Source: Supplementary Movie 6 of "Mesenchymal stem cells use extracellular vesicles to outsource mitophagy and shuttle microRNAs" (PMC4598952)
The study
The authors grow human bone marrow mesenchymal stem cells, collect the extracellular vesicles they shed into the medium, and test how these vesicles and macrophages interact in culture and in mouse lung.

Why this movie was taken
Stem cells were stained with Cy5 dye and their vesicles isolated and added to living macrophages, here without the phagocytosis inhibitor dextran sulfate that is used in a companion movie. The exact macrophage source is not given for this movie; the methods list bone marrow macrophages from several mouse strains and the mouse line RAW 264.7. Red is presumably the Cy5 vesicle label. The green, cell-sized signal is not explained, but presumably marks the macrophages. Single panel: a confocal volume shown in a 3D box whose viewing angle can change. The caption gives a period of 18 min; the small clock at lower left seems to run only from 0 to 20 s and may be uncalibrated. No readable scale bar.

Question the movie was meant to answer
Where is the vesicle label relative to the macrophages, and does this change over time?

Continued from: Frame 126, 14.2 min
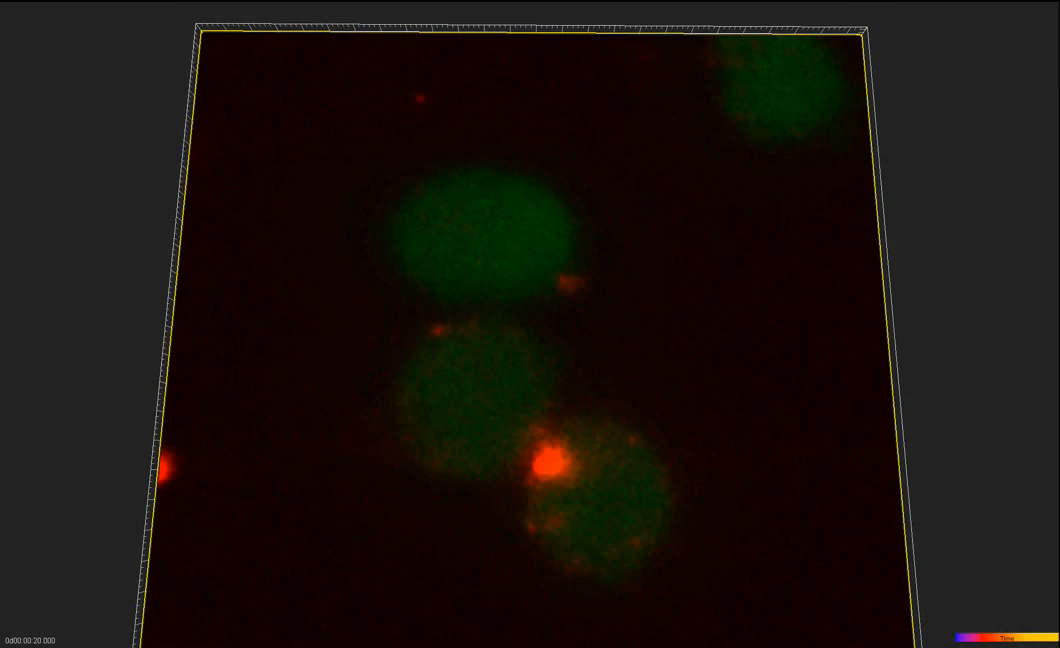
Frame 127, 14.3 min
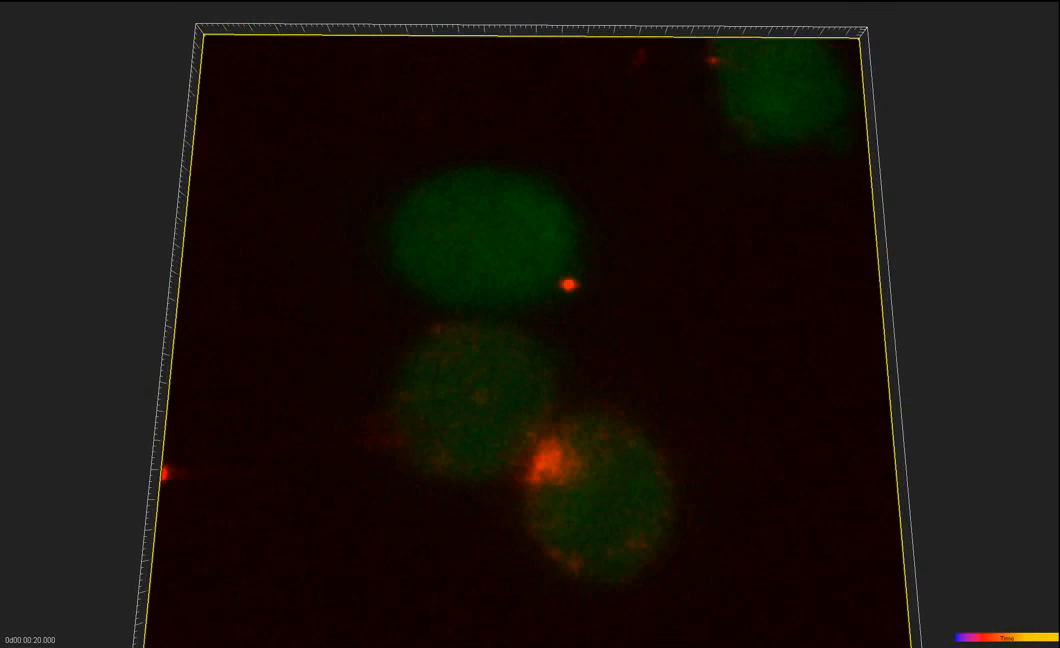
The macrophages and their cargo have not changed: the clock stays at 20 s, and the section has stepped to another depth. The lower cell's spot is now compact and bright, so this is close to its true level, and it sits at the fading edge of the cell's signal. Surface attachment, or a particle resting against the cell, therefore fits better than deep uptake, if this is the spot seen earlier.

The upper neighbour gives a better hint of internal cargo. A few faint puncta lie within its profile, one near the centre and far from the lateral membrane while the profile is still broad. That fits an endosome, though blur from label on the membrane above or below remains possible.

The large body is dimmer and irregular, as expected near its end in depth, and its diffuse edge overlaps the formerly topmost cell, still consistent with partial engulfment. The fourth cell now has a spot at its margin, so my "nearly label-free" description held only for that earlier depth.

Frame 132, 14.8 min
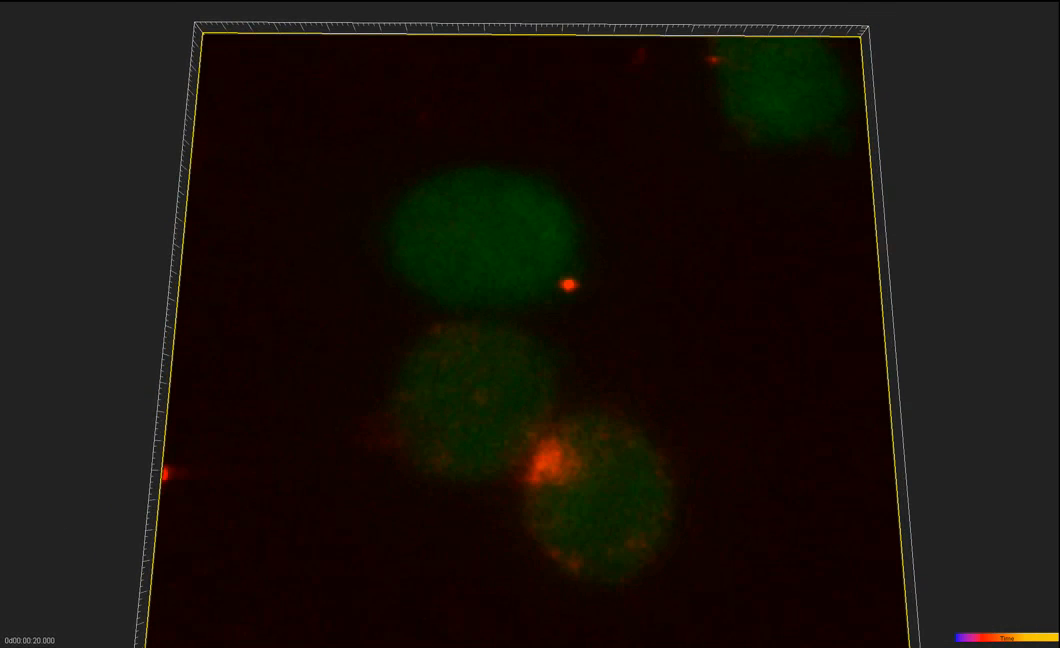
The macrophages and their cargo have not visibly changed: the clock stays at 20 s, and the section holds at nearly the same depth. The slight differences among the faintest puncta in the upper neighbour are no larger than a tiny step in depth or noise would give, so they are not evidence of endosomes moving.

The arrangement therefore stands as before. The formerly topmost cell keeps its puncta mostly near the rim, with the large Cy5 body over its margin, consistent with cortical endosomes or bound vesicles and a partly engulfed or tethered aggregate. The upper neighbour keeps its faint punctum near the centre, still the better hint of internal cargo at this level. The lower cell's interior remains nearly label-free, with its bright spot at the fading edge of the cell signal. Without a membrane marker, this view cannot separate attachment from a shallow endosome there, although attachment still seems likelier.

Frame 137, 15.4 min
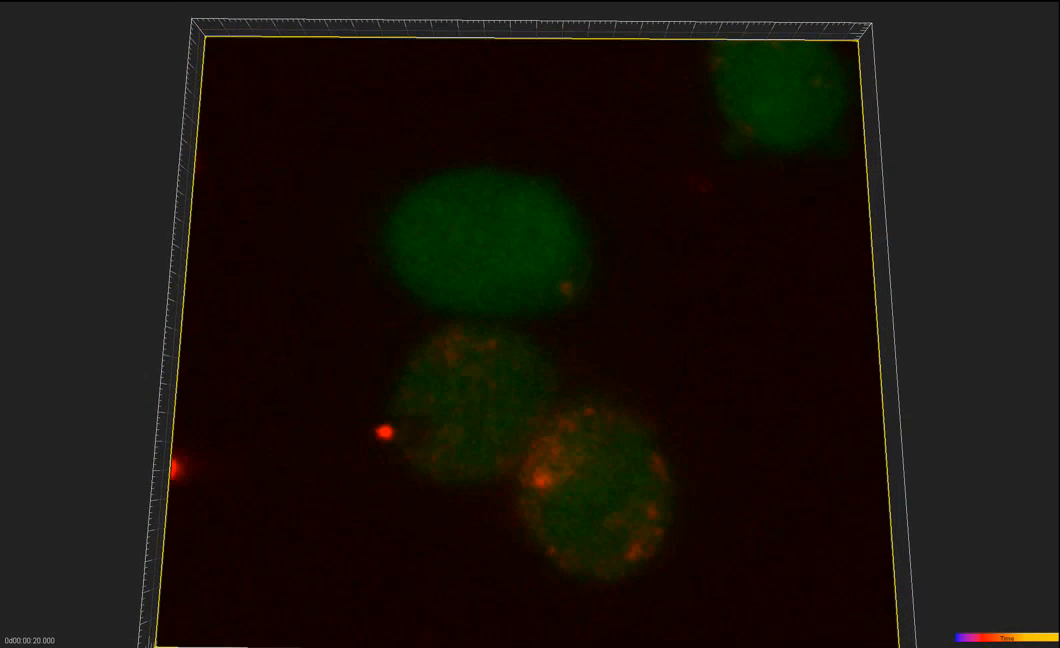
The macrophages and their cargo have not changed: the clock stays at 20 s, and the section has advanced in two abrupt steps to a deeper part of the sequence, so the large Cy5 body's fading marks its depth limit, not digestion.

The case for uptake strengthens in the formerly topmost cell. Beneath the body's bright mass lie a compact spot and dim patches within the cell's margin, and more patches line its opposite side, some set in from the rim around a label-poor centre. Endosomes around a nucleus fit well; the macrophage may be taking in smaller pieces from an aggregate too large to engulf whole, though separate vesicles could have gathered there.

The upper neighbour's central punctum disappears while its profile stays broad, as expected of a small internal object rather than one on the upper or lower membrane. A bright new spot lies just outside this cell, so it is not internalised. Beside it, the cell's own signal drops to about half over a zone that reaches the margin without a brighter rim, which could be a pocket open to the outside or a vacuole pressed against the membrane.

The lower cell's spot fades as the cell's profile widens past it, which fits a particle on a sloping surface; its interior remains nearly label-free.

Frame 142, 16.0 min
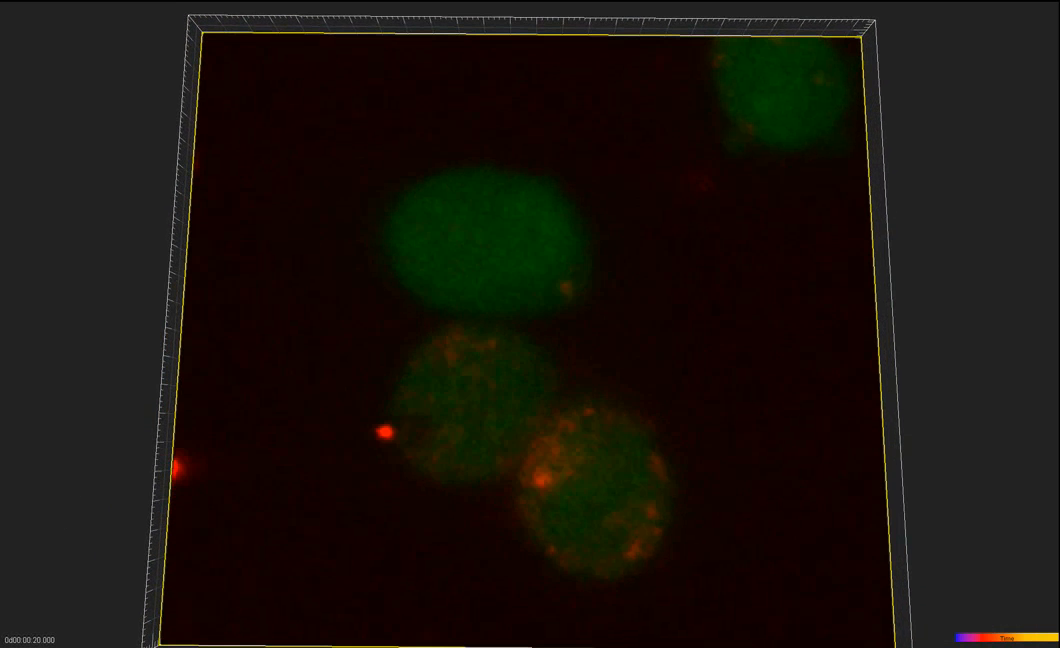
The macrophages and their cargo have not visibly changed: the clock stays at 20 s, the section holds its depth, and only the viewing angle shifts very slightly. Each cell's Cy5 pattern keeps its layout, so nothing here shows endosomes moving, fusing or digesting their contents.

The steady view does show how label is shared at this level. The formerly topmost cell still holds the most, in patches of uneven size on two opposite sides of a label-poor centre. Several are set in from the rim, as expected for endosomes or phagosomes in cytoplasm around a presumed nucleus. The upper neighbour has dimmer patches, mainly toward the lower cell, while the bright cluster beside it remains outside. The fourth cell has only a few faint puncta.

The lower cell's dim spot now lies just inside its profile, so a shallow endosome remains possible, although a particle on a sloping surface would look the same.

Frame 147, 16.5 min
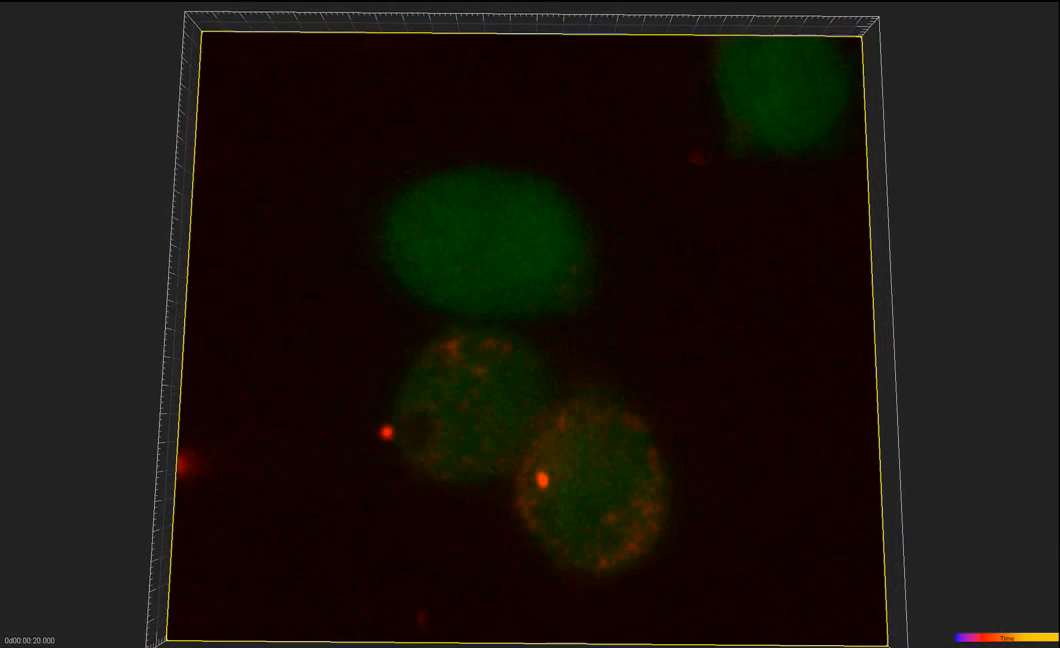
The formerly topmost macrophage now gives the best evidence so far of cargo inside its outline. The section steps once to a new depth and then holds, with the clock still at 20 s. At this level, a compact, bright Cy5 spot comes into sharp focus, set in from that cell's margin and surrounded by its own signal while its profile is still broad. An endosome or phagosome holding a vesicle cluster fits well. However, the spot lies under the footprint of the large body, so it may instead be one of that body's satellites pushed into a deep membrane pocket still open to the outside. Dimmer patches follow much of the rim around a label-poor centre.

The upper neighbour shows a clearer rounded zone, low in both signals, just inside its margin beside the bright outside spot. A thin, only slightly brighter rim now separates it from the outside. This could be a fluid-filled vacuole or macropinosome, but the zone reached the margin without such a rim at the previous level, so a surface pocket fits equally well. The spot itself remains outside, so proximity does not show that it is being engulfed.

The lower and fourth cells lose nearly all their spots at this depth, so their larger captured particles are confined to other levels and the contrast between cells persists.

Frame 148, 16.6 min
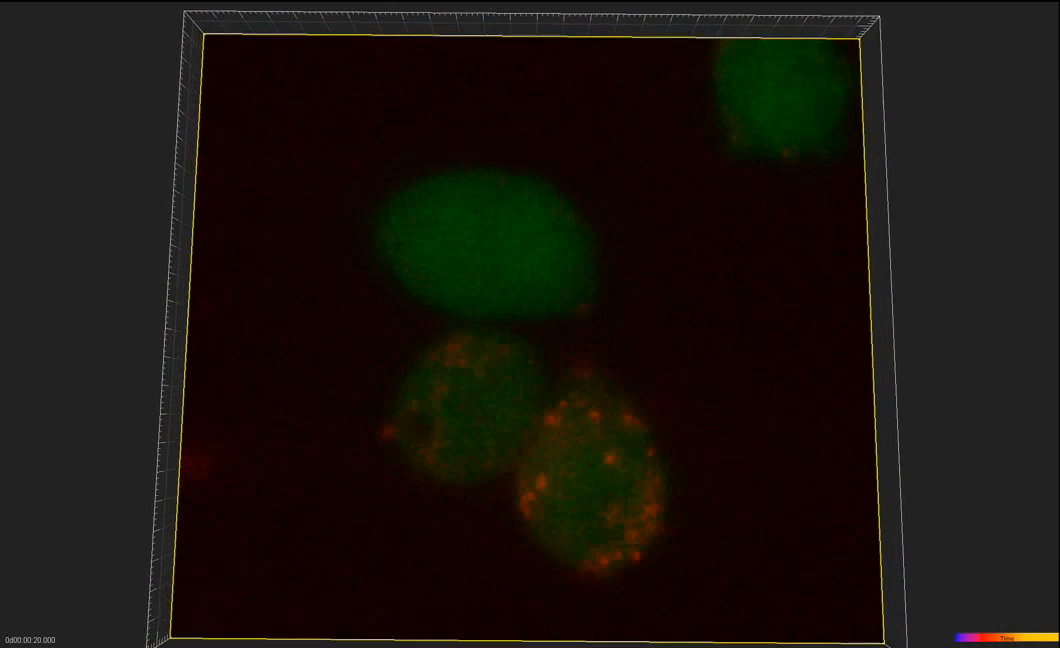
The macrophages have probably not changed: the clock stays at 20 s and the section has stepped to another depth, so the new puncta were revealed rather than newly captured. The compact spot in the formerly topmost cell and the one outside its neighbour both dim in place, as expected near their depth limits, not from digestion or release.

The formerly topmost cell now resolves into many discrete Cy5 puncta, most in the outer cytoplasm but several set well inward, one near the middle while the profile is still broad. This adds to the case for uptake and fits many separate endosomes or phagosomes, though blur from the membrane above or below could contribute.

The upper neighbour's dark zone persists at this level, slightly better closed off by a rim of cell signal, with dim Cy5 patches beside it and faint signal toward the outside. It contains no clear vesicle label. Since it met the margin without a rim at shallower levels, a pocket that opens there is as likely as a closed vacuole or macropinosome. The lower and fourth cells show only faint marginal spots, so the contrast between cells holds.

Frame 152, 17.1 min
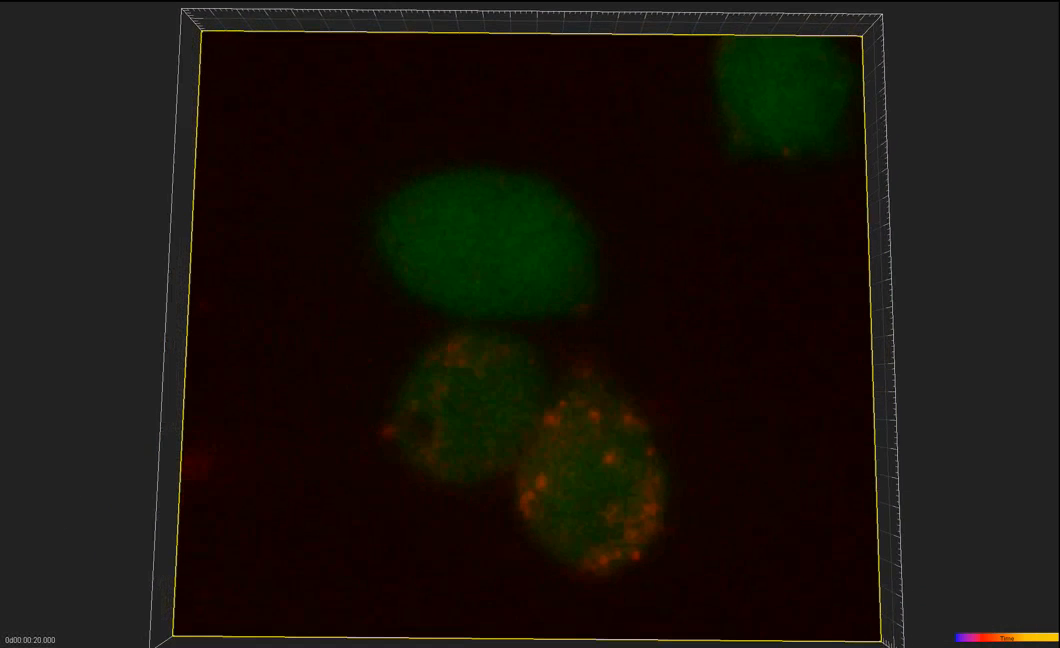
The macrophages and their cargo have not visibly changed: the clock stays at 20 s, the section holds its depth, and only the viewing angle shifts slightly. Every Cy5 punctum keeps its place within its cell, but with time stopped this says nothing about whether the endosomes are mobile.

The steady view shows all four cells at one level, and the link between label and cell signal noted earlier now extends to the fourth cell. The two macrophages rich in Cy5 have the weaker, more mottled green signal, while the lower and fourth cells are brighter, smoother and nearly free of label inside. The upper cells were already dimmer at the start, before label built up, so this is a lasting difference between cells rather than dye lost during uptake. It may mark macrophages in different states, or simply loaded with different amounts of dye. Their Cy5 is mostly in discrete puncta rather than an even haze, which favours packaged cargo over free dye flooding through a leaky membrane, though it does not rule out damage.

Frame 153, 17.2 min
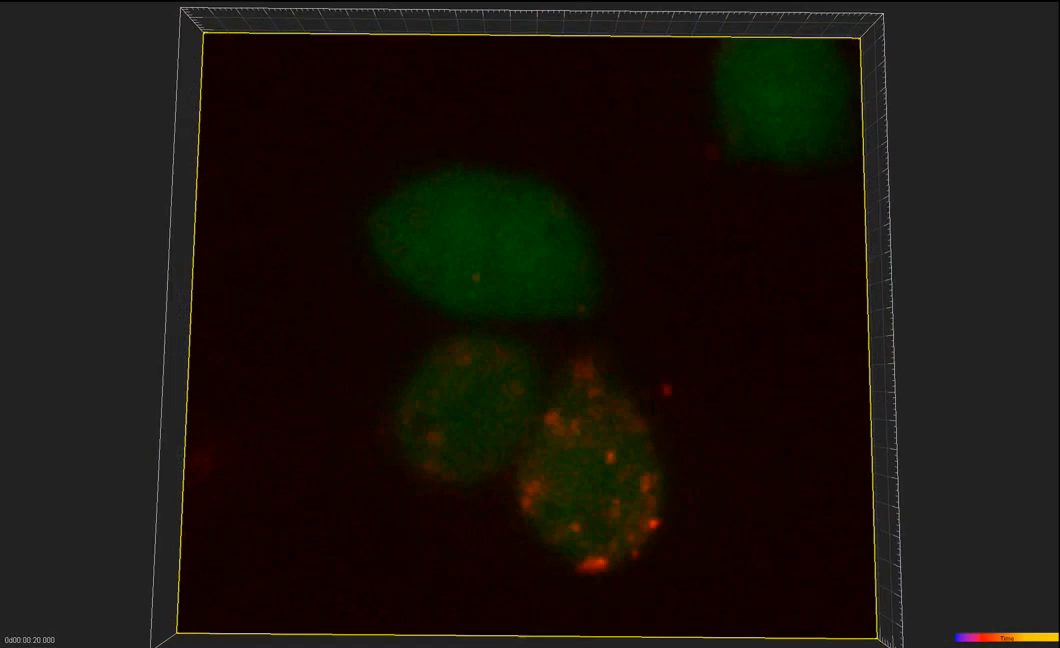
The macrophages have probably not changed: the clock stays at 20 s and the section has stepped to another depth, so label was revealed rather than newly captured.

The formerly topmost cell now shows both likely stages of capture at one level. A bright Cy5 patch lies flattened along its margin, as expected for a cluster held against the membrane or in a shallow phagocytic cup, while a compact punctum well inside keeps its place from the previous level, fitting an endosome or phagosome with some depth. Label also marks a narrow extension of this cell, possibly a protrusion. An isolated spot nearby remains free.

The upper neighbour's dark zone shrinks to a trace behind a clearer rim of cell signal while the profile stays broad, so the zone ends inside the cell at this level. That fits the end of a vacuole or the blind end of a pocket that opens at other levels. The lower cell has a small punctum inside its broad profile, so my "nearly label-free" description needs softening: it may have internalised a little cargo, still far less than its neighbours.

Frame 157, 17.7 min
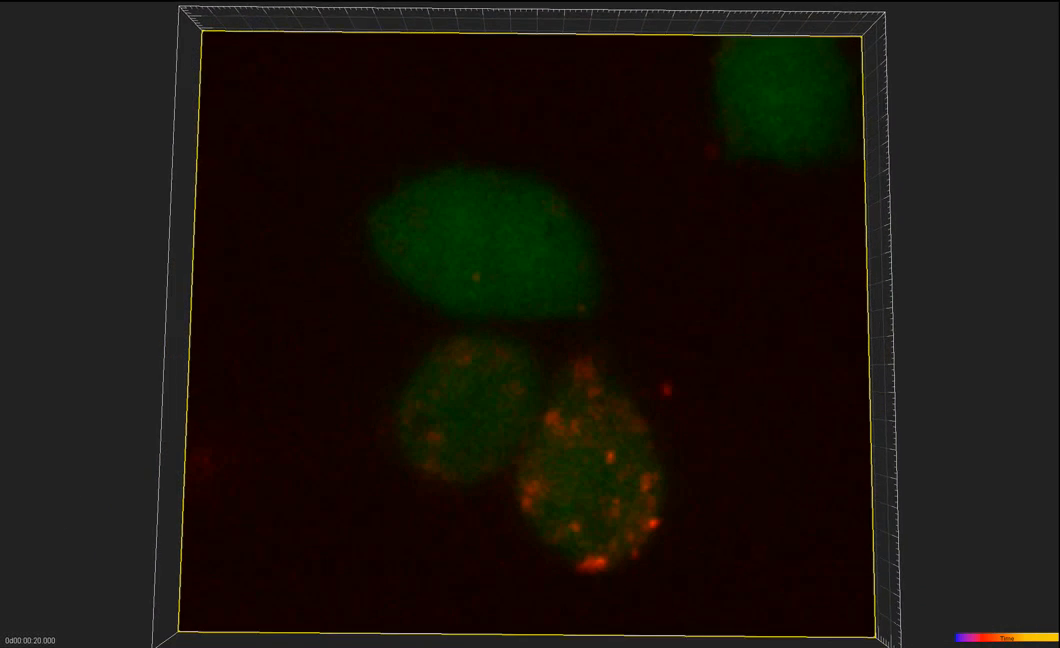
The macrophages and their cargo have not visibly changed: the clock stays at 20 s and the section holds its depth with only a slight tilt. The same stored time point is being shown again, so the fixed puncta do not mean that endosomes have stopped moving. Nor does the persistence of the lower cell's faint punctum add to the evidence that this cell has taken up cargo.

At this level, the formerly topmost cell holds vesicle label both at its margin and well inside, and its neighbour holds dimmer patches. The lower and fourth cells have little, and one spot remains free. With the earlier build-up of label on the two upper cells, this favours surface capture followed by uptake into endosomes or phagosomes, unevenly among cells. Without a membrane or endosome marker, the inner puncta are probably internalised rather than proven so, and their later fate is not shown.

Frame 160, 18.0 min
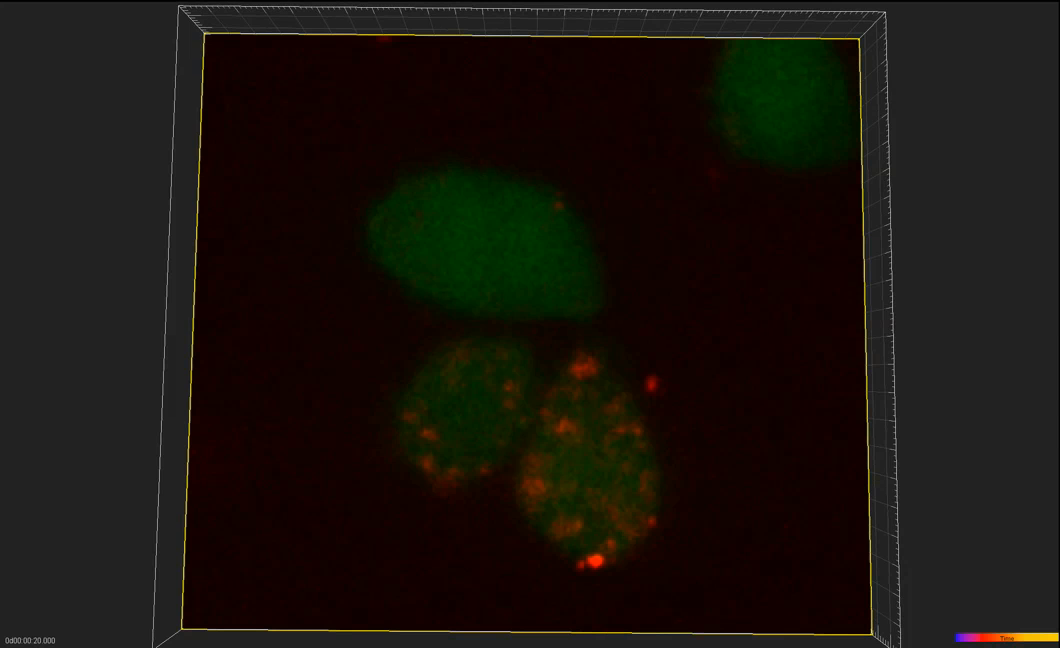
The macrophages have probably not changed: the clock stays at 20 s, and the section steps once to a new depth and then holds, so the altered label reflects position rather than uptake or loss.

The formerly topmost cell's inner punctum disappears while its profile stays broad, which favours a small endosome or phagosome over a particle on the upper or lower membrane. The same reasoning modestly supports the lower cell's faint punctum as internal cargo. My reading of the flattened marginal patch as a possible shallow cup looks weaker, because it now resolves into a compact cluster with a small neighbour at the cell's edge, probably attached or only partly enclosed.

The upper neighbour's puncta form an arc around a label-poor centre, several set in from its rim, as expected for endosomes around a nucleus. Captured label thus remains concentrated in these two cells; uptake is likely, but enclosure and cargo fate remain unproven.

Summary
Macrophages bind particles through surface receptors and carry cargo inward in endosomes or phagosomes; without dextran sulfate, scavenger-receptor uptake should be open, a main route for microvesicles in alveolar macrophages [PMC9094433]. At 0.0 min most distinct Cy5 label, presumably vesicle clusters, lies outside the presumed macrophages. The rounded upper cell is then replaced by two lobes of division-like proportions, and detectable puncta over these upper cells rise from about 4 to nearly 50 by 2.3 min and roughly 80–100 by 3.1–3.5 min, when the rise levels off. The lower cell reaches only about 7. One large Cy5 body stayed between the upper cells, while others met a margin and were then gone, including the largest, at the lower cell at about 1.2 min. Contact alone did not ensure capture.

From about 3.5 min the clock stays at 20 s, so later changes come from tilting and sectioning one stored volume. Sections show puncta within both upper cells, often around a label-poor centre, while the large body sits at a margin, probably tethered or partly engulfed. The label times are playback positions. The clock steps 0 to 20 probably count 21 volumes; if these span the captioned 18 min, they are about 54 s apart.

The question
The movie answers the question partly. Vesicle label shifts from mostly outside the macrophages (0.0 min) to concentrated on or in two of them (2.3–3.5 min; overview at 7.5 min). Sections then place some label inside their profiles: a compact spot surrounded by cell signal (16.5 min), though it lies under the large body and may be a satellite in a deep pocket, and many puncta set in from the rim (16.6–18.0 min). Other label stays at margins or free (14.2, 18.0 min). Uptake is therefore likely, but without a membrane or endosome marker enclosure is unproven, and the depth evidence covers only the final time point. In the dextran sulfate companion, at lower magnification, most label sits in clumps against cell margins, without such obvious scattered puncta. That fits inhibited entry, but two movies at different scales do not measure it.

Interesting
First, neighbouring macrophages differ: the two label-rich cells have weaker, more mottled cell signal. The upper cells were already dimmer at 0.0 min and did not dim further, so uptake did not cause this. The pair may be sisters sharing a state. I am confident of the difference, but not its cause. Live imaging with a chromosome marker, a viability dye and an inert-bead uptake assay would help.

Second, the large Cy5 body stays at a margin while smaller puncta lie inside. Macrophages may internalise small pieces of an aggregate too large to engulf, or engulfment may be unfinished: it was held for about 6 min at most, whereas slow sinking phagocytosis of red cells takes 10–25 min in peritoneal macrophages [PMC7948798]. Confidence is low, because separate vesicles could supply those puncta. Actin and membrane markers, with size-sorted vesicles, could test this.

Third, the upper neighbour has a rounded zone low in both signals that spans several depths (15.4–16.6 min) and shrinks to a trace by 17.2 min. It reaches the margin without a rim at its first levels and gains a thin rim at later ones, so it could be a pocket open to the outside or a vacuole or macropinosome, without detectable vesicle label. Confidence in either is low. A small inert fluid dye plus a membrane label would separate them.

